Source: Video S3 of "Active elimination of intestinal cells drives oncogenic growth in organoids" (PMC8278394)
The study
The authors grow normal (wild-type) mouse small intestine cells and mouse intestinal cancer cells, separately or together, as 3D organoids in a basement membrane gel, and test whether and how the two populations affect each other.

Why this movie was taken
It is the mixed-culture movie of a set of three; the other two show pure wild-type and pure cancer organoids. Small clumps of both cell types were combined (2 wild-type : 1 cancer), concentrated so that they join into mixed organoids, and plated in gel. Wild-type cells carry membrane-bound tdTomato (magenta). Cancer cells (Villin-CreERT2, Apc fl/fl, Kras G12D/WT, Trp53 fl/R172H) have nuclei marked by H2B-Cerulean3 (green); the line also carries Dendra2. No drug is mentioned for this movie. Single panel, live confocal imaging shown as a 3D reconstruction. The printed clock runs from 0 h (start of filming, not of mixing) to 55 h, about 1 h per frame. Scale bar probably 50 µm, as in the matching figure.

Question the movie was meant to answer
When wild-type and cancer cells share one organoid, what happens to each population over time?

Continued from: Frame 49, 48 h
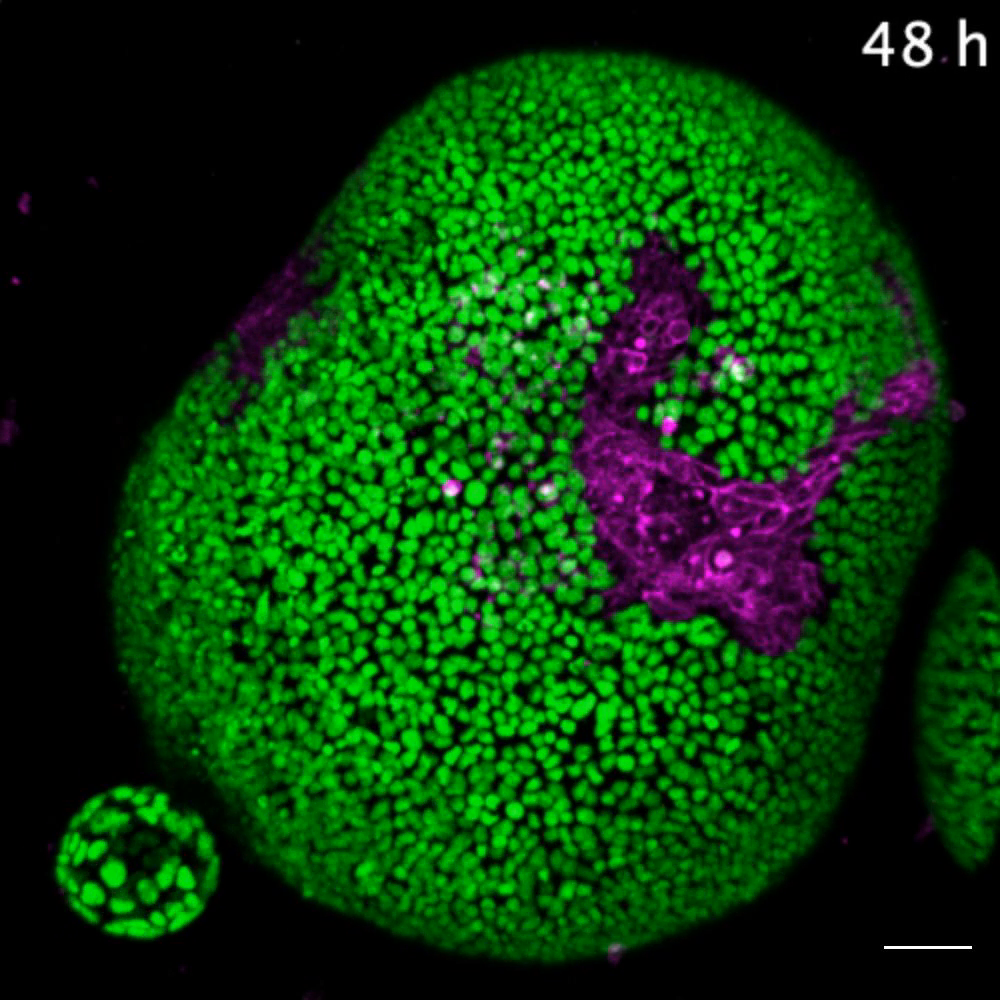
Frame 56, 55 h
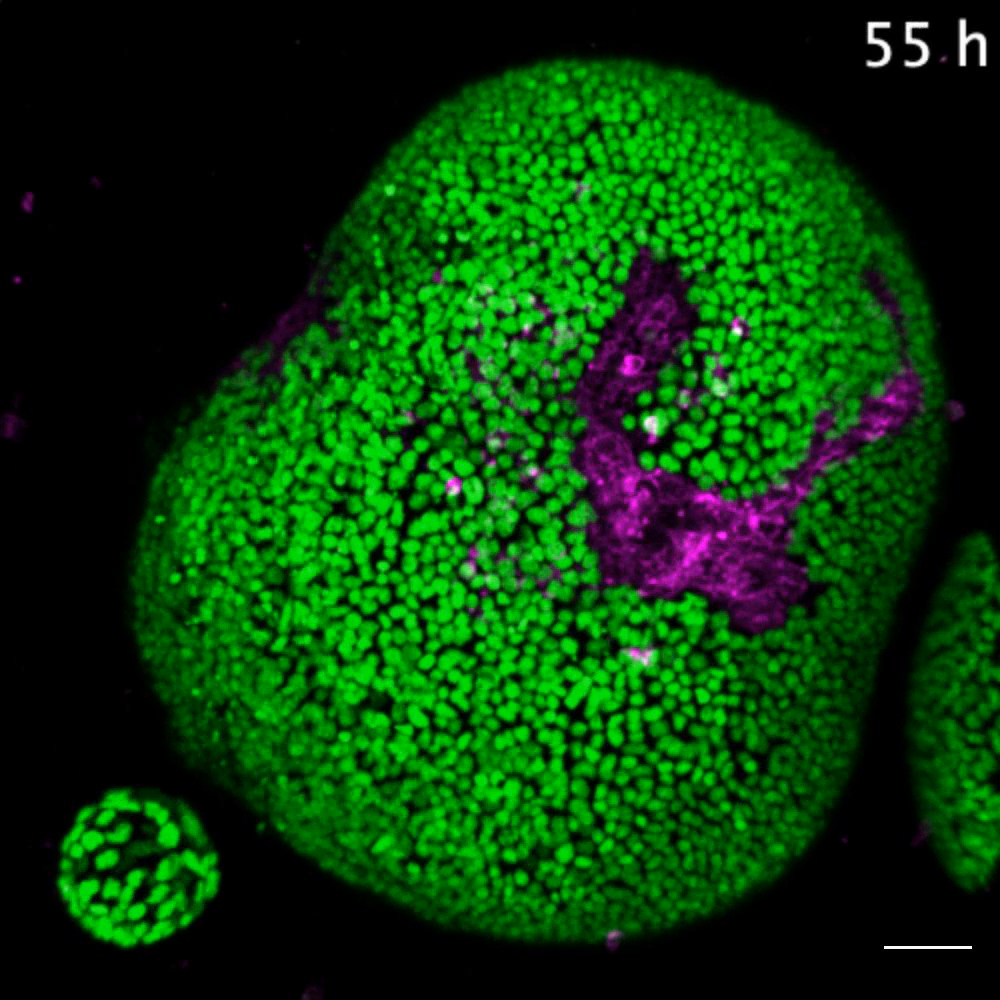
Wild-type cells keep losing ground as the shared cyst deflates, but they are not eliminated by the end of filming. The picture stamped 55 h repeats the one at 52 h, so 54 h is the last new view. By then the cyst has narrowed by another 5 to 6%, and its outline folds inward at the left patch, leaving only a thin strip of tdTomato-positive tissue. The wall may be buckling as fluid leaves, or wild-type cells there may be contracting. The fold also hides tissue, so true loss is uncertain. Small, compact cancer-marker specks appear along it, possibly fragments of dying cancer cells.

The right patch loses about a third of its visible area by 54 h. It retracts along its lower edge, and the neck of its upper arm thins by about half beside the cancer bulge. Its polygonal net becomes dense and crumpled, as relaxation, cell loss or both would produce. The large interior body fades by about 51 h, and a mixed-marker body appears beyond the lower border at 51 h, probably debris, though its origin is untraced.

The cancer-only organoid on the right enlarges, so growth has not stopped culture-wide. The small one gains more, smaller nuclei without widening, suggesting division. Progressive wild-type loss fits competition, but the pure cultures are needed to judge it.

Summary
Wild-type and cancer cells share the wall of one fluid-filled cyst, where area depends on division, stretching and cell loss. From 0 to about 20 h the cyst inflates, probably through ion and water transport. Wild-type patches open from compact clusters into a thin polygonal net, gaining area without clear evidence of gaining cells; early saturation of tdTomato exaggerates how compact they looked. Cancer nuclei show repeated division figures, so the cancer wall adds cells as it stretches.

Wild-type cells hold nearly a third of the visible wall at 13 to 20 h, then about a quarter at 27 h and a sixth at 34 h, as cancer cells press a wedge into the right patch. Cancer nuclei keep their density while the wall grows, then pack more tightly between 34 and 41 h. In that interval persistent dense bodies appear inside the right patch and its net breaks up, consistent with wild-type cells dying or being extruded. The cyst is about two-thirds wider at 41 h than at 0 h, then slowly deflates from about 43 h. By 54 h the right patch is a narrow, crumpled remnant and the left a thin strip at an infolding. Wild-type cells persist, but cover under a tenth of the visible wall. The picture stamped 55 h repeats that at 52 h.

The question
The movie answers partly. Cancer cells expand and come to form nearly all of the visible wall. Wild-type cells first spread (0 to about 20 h). Their visible area peaks at about 20 to 25 h, slips by roughly a quarter by 34 h, holds in the right patch until about 41 h, then falls quickly. About two-thirds of the peak is gone by 54 h. The right patch shows this best; the left turns and folds out of view.

The matching pure cultures strengthen the case. The pure wild-type organoid grows to about three times its projected area in 55 h, adds buds and keeps an intact net. The pure cancer organoid nearly doubles in diameter and does not deflate. Progressive wild-type loss is therefore not simply the fate of wild-type cells under this imaging, and in related work by the same group wild-type cells are gradually lost from mixed cultures (PMC8666359).

The movie still does not prove that contact with cancer cells causes the loss. Overstretching in a large shared cyst or local stress could contribute. Wild-type nuclei are unmarked, so deaths and divisions cannot be counted, and each condition is one organoid without a death reporter. tdTomato also dims and H2B-Cerulean3 brightens in the pure cultures, so brightness alone is not a sign of losing or winning.

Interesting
1. The cyst outline flattens along the left wild-type patch by 27 h, before deflation, and folds there late in the movie. Under shared luminal pressure, a flatter region suggests higher tension or stiffness in wild-type tissue. A cancer-lined part of the wall beside the right-hand neighbour also indents late, so outside contact can shape the cyst too. Moderately sure of the shape, unsure of the cause. Laser cuts in each population and myosin inhibition would test it.

2. The cancer wedge becomes a rounded bulge with a smooth border, beside flattened wild-type cells. This could reflect growth pressure, which the rising density of cancer nuclei would fit, or tension along the border. Fairly sure of the shape. Actomyosin imaging, border ablation and blocking cancer-cell division would separate these.

3. Wild-type cells flatten many hours before the dense bodies multiply. Stretching might sensitise them to loss, or accompany a change of state; wild-type cells in mixed cultures revert to a fetal-like state and form fewer crypt-like structures (PMC8666359). The pure wild-type organoid also opens a broad polygonal net while still growing, so flattening alone is not enough. The link is speculative. Live death and stem-cell reporters, with controlled inflation of pure wild-type organoids, would test it.

